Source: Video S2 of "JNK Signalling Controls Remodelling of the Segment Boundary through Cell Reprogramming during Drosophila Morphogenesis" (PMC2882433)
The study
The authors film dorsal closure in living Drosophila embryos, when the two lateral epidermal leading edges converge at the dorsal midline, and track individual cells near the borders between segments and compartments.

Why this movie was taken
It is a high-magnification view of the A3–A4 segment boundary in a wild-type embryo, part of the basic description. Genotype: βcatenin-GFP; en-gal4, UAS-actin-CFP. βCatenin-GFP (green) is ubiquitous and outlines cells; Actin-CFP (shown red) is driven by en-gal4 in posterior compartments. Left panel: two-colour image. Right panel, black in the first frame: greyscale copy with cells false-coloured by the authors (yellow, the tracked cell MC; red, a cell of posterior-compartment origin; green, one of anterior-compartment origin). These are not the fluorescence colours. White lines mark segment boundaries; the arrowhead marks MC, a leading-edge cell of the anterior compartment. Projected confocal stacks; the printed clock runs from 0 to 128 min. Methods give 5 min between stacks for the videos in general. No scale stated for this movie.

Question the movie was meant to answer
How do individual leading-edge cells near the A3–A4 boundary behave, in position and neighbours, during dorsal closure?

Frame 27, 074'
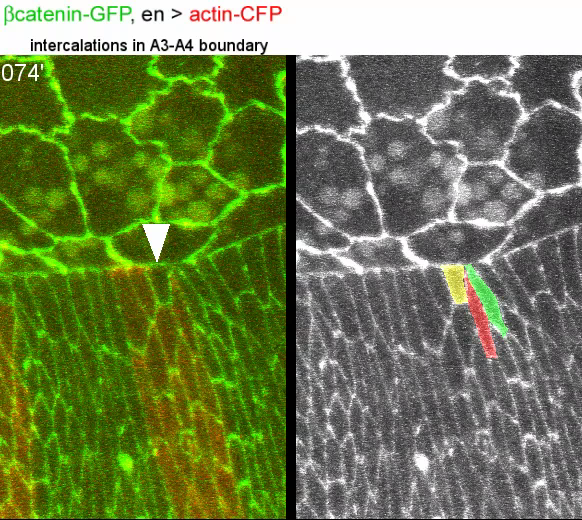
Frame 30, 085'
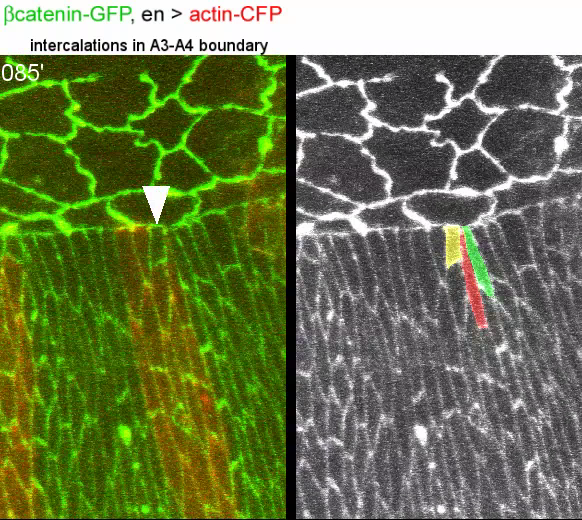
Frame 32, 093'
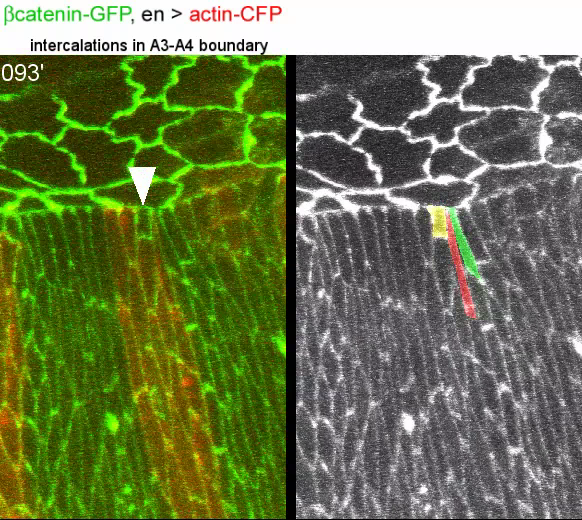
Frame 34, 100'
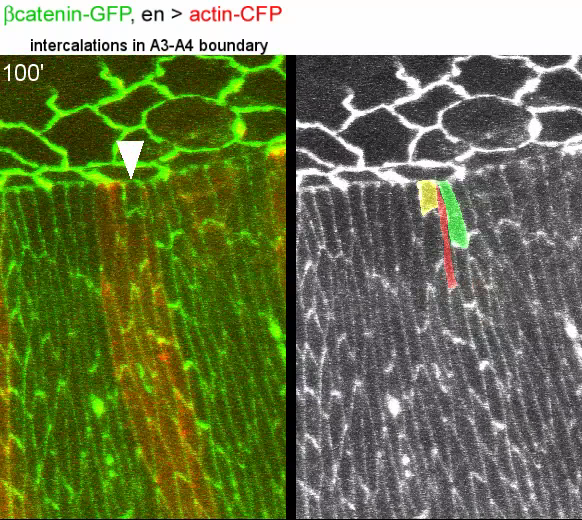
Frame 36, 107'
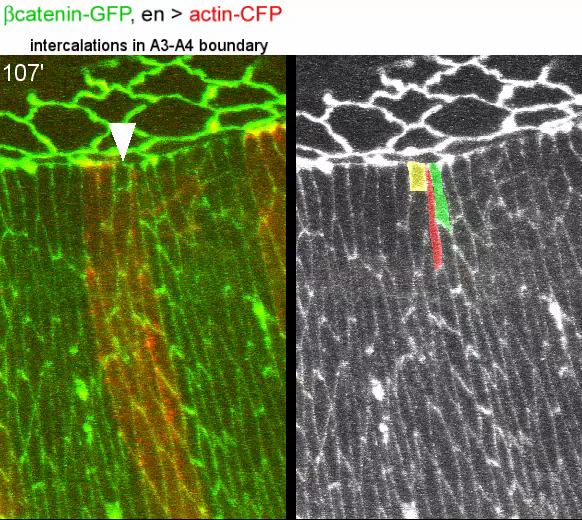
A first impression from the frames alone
MC ends surrounded by posterior A3 cells but shows no detectable engrailed-driven Actin-CFP. Seen: as the A3 cell inserts, MC becomes bordered by reporter-positive cells on both flanks and behind, yet its interior stays at background to 128'. Known: posterior-compartment cells express engrailed, and a Gal4-driven reporter lags behind a change in the endogenous gene. Inference: either an anterior cell is stably lodged across a compartment boundary, or MC is changing fate and Actin-CFP has not yet accumulated. Either would be unusual for compartment cells that normally do not mix.

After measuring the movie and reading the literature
Mixer cell shows almost no engrailed reporter signal
A cell from the front half of one fly segment moves into the back half of its neighbour and stays nearly dark for the back-half reporter; the paper already shows that such cells do make Engrailed protein, while engrailed reporters mark them faintly or not at all.

The first reader saw the tracked cell MC end among posterior cells of segment A3 without lighting up for the engrailed-driven reporter. The geometry is right: from about 74 min positive cells lie on both sides of MC and behind it. The darkness is right too, with a narrower wording. MC is below both flanks in 15 of 15 frames from 27 to 41, at an average 2% of the anterior-to-posterior difference. It still exceeds 95% of anterior positions in 3 of 15 frames, including the last, by 13-22%. The movie cannot exclude a signal of roughly 10-25% of a posterior cell. The inserted posterior cell, equally thin, is detected by the same mask.

In Video S1, 4 of 5 marked mixer cells are within 10% of anterior background at 170 min. The fifth reads 0.32 there and higher in earlier frames, and a second cell rose to 0.37-0.49 for a few frames. These masks are only a few source pixels wide, so the repeat is good but not clean.

The reader offered two readings: a lodged anterior cell, or a cell changing fate ahead of its reporter. The source paper decides for fate change, in other embryos. Engrailed protein in mixer cells rises from about 28% of posterior level at stage 13 to about 70% at mid stage 14, in cells that carry anterior markers. All of 76 control segments mix, against about 60% of 82 with anterior engrailed RNAi; the remaining 60% means that RNAi is incomplete or Engrailed is not the only requirement. JNK is needed for the protein. The paper also answers the reporter question: en-lacZ is negative in a mixer cell that stains for Engrailed, and en-gal4>lamin-GFP in mixer cells is visible only at maximum brightness, a figure to which Methods points. Fig 1C prints stills of this same movie.

What is untested is why the reporter is so low. Delay after a weak start fits Fig S6. Poor response of the driver to this late mode of expression fits equally, and the authors suggest a different mechanism of control. Protein and CFP were never measured in the same cell, so neither movie separates the two.

Conclusion: a real observation, 1 of 1 cell here and 4 of 5 in Video S1 at the end, whose explanation is in the source paper. What I add is a measurement of the CFP level. 'Not yet accumulated' is plausible but unproven. Low interest as a new finding.

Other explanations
1. Anterior cell lodged in the posterior compartment with no fate change (about 0.04). For: reporter near background. Against: En protein in MCs, fewer mixed segments on en RNAi, weak late en-gal4 activity. Missing test: En stain of this embryo.
2. Posterior-origin cell that lost the reporter (about 0.01). Against: near background already at frames 20-23 (-0.06 to 0.17); Ptc, Ena and ptc-gal4 positive.
3. Projection, compression or display hides CFP in a small cell (about 0.05). For: sensitivity only 10-25%; small excess in 3 of 15 frames; uneven Video S1 values. Against: the same mask detects the thin PI cell; en-lacZ, a different reporter, is also negative. Missing test: raw stacks.
4. Within the best explanation: reporter delay against weak driver response. Undecided.

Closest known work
PMC2882433 (source, opened) is the nearest: same cell, same movie, same conclusion. What is left: a measurement of Actin-CFP in MC, which the paper does not give; it adds no new biology.
PMC3989595 (opened at passages): wing-disc regeneration; boundary crossing and engrailed change with JNK; cites the source. Differs: damage-induced, discs.
PMC5344535 (opened at passages): leading-edge JNK and segment identity; only cites mixer cells.
PMC5495517 (opened at passages): Egfr induces En in lateral epidermis; nothing on mixer cells in the passages returned.
PMC10686433 (opened at passages): small engrailed reporters can fail to follow En in discs; a distant precedent for reporter mismatch.

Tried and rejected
Far-left band as sole reference made MC look raised (60 v 50 at frame 34, 63 v 51 at frame 35). Sampling many anterior positions removed most of this, but with stricter sampling a small excess survives in 3 of 15 frames. First Video S1 registration (r=0.53, at the limit of its search) replaced. Video S1 frames 58 and 60 set aside for overlay mismatch, values stated. Five searches found no later work on en reporters in mixer cells.

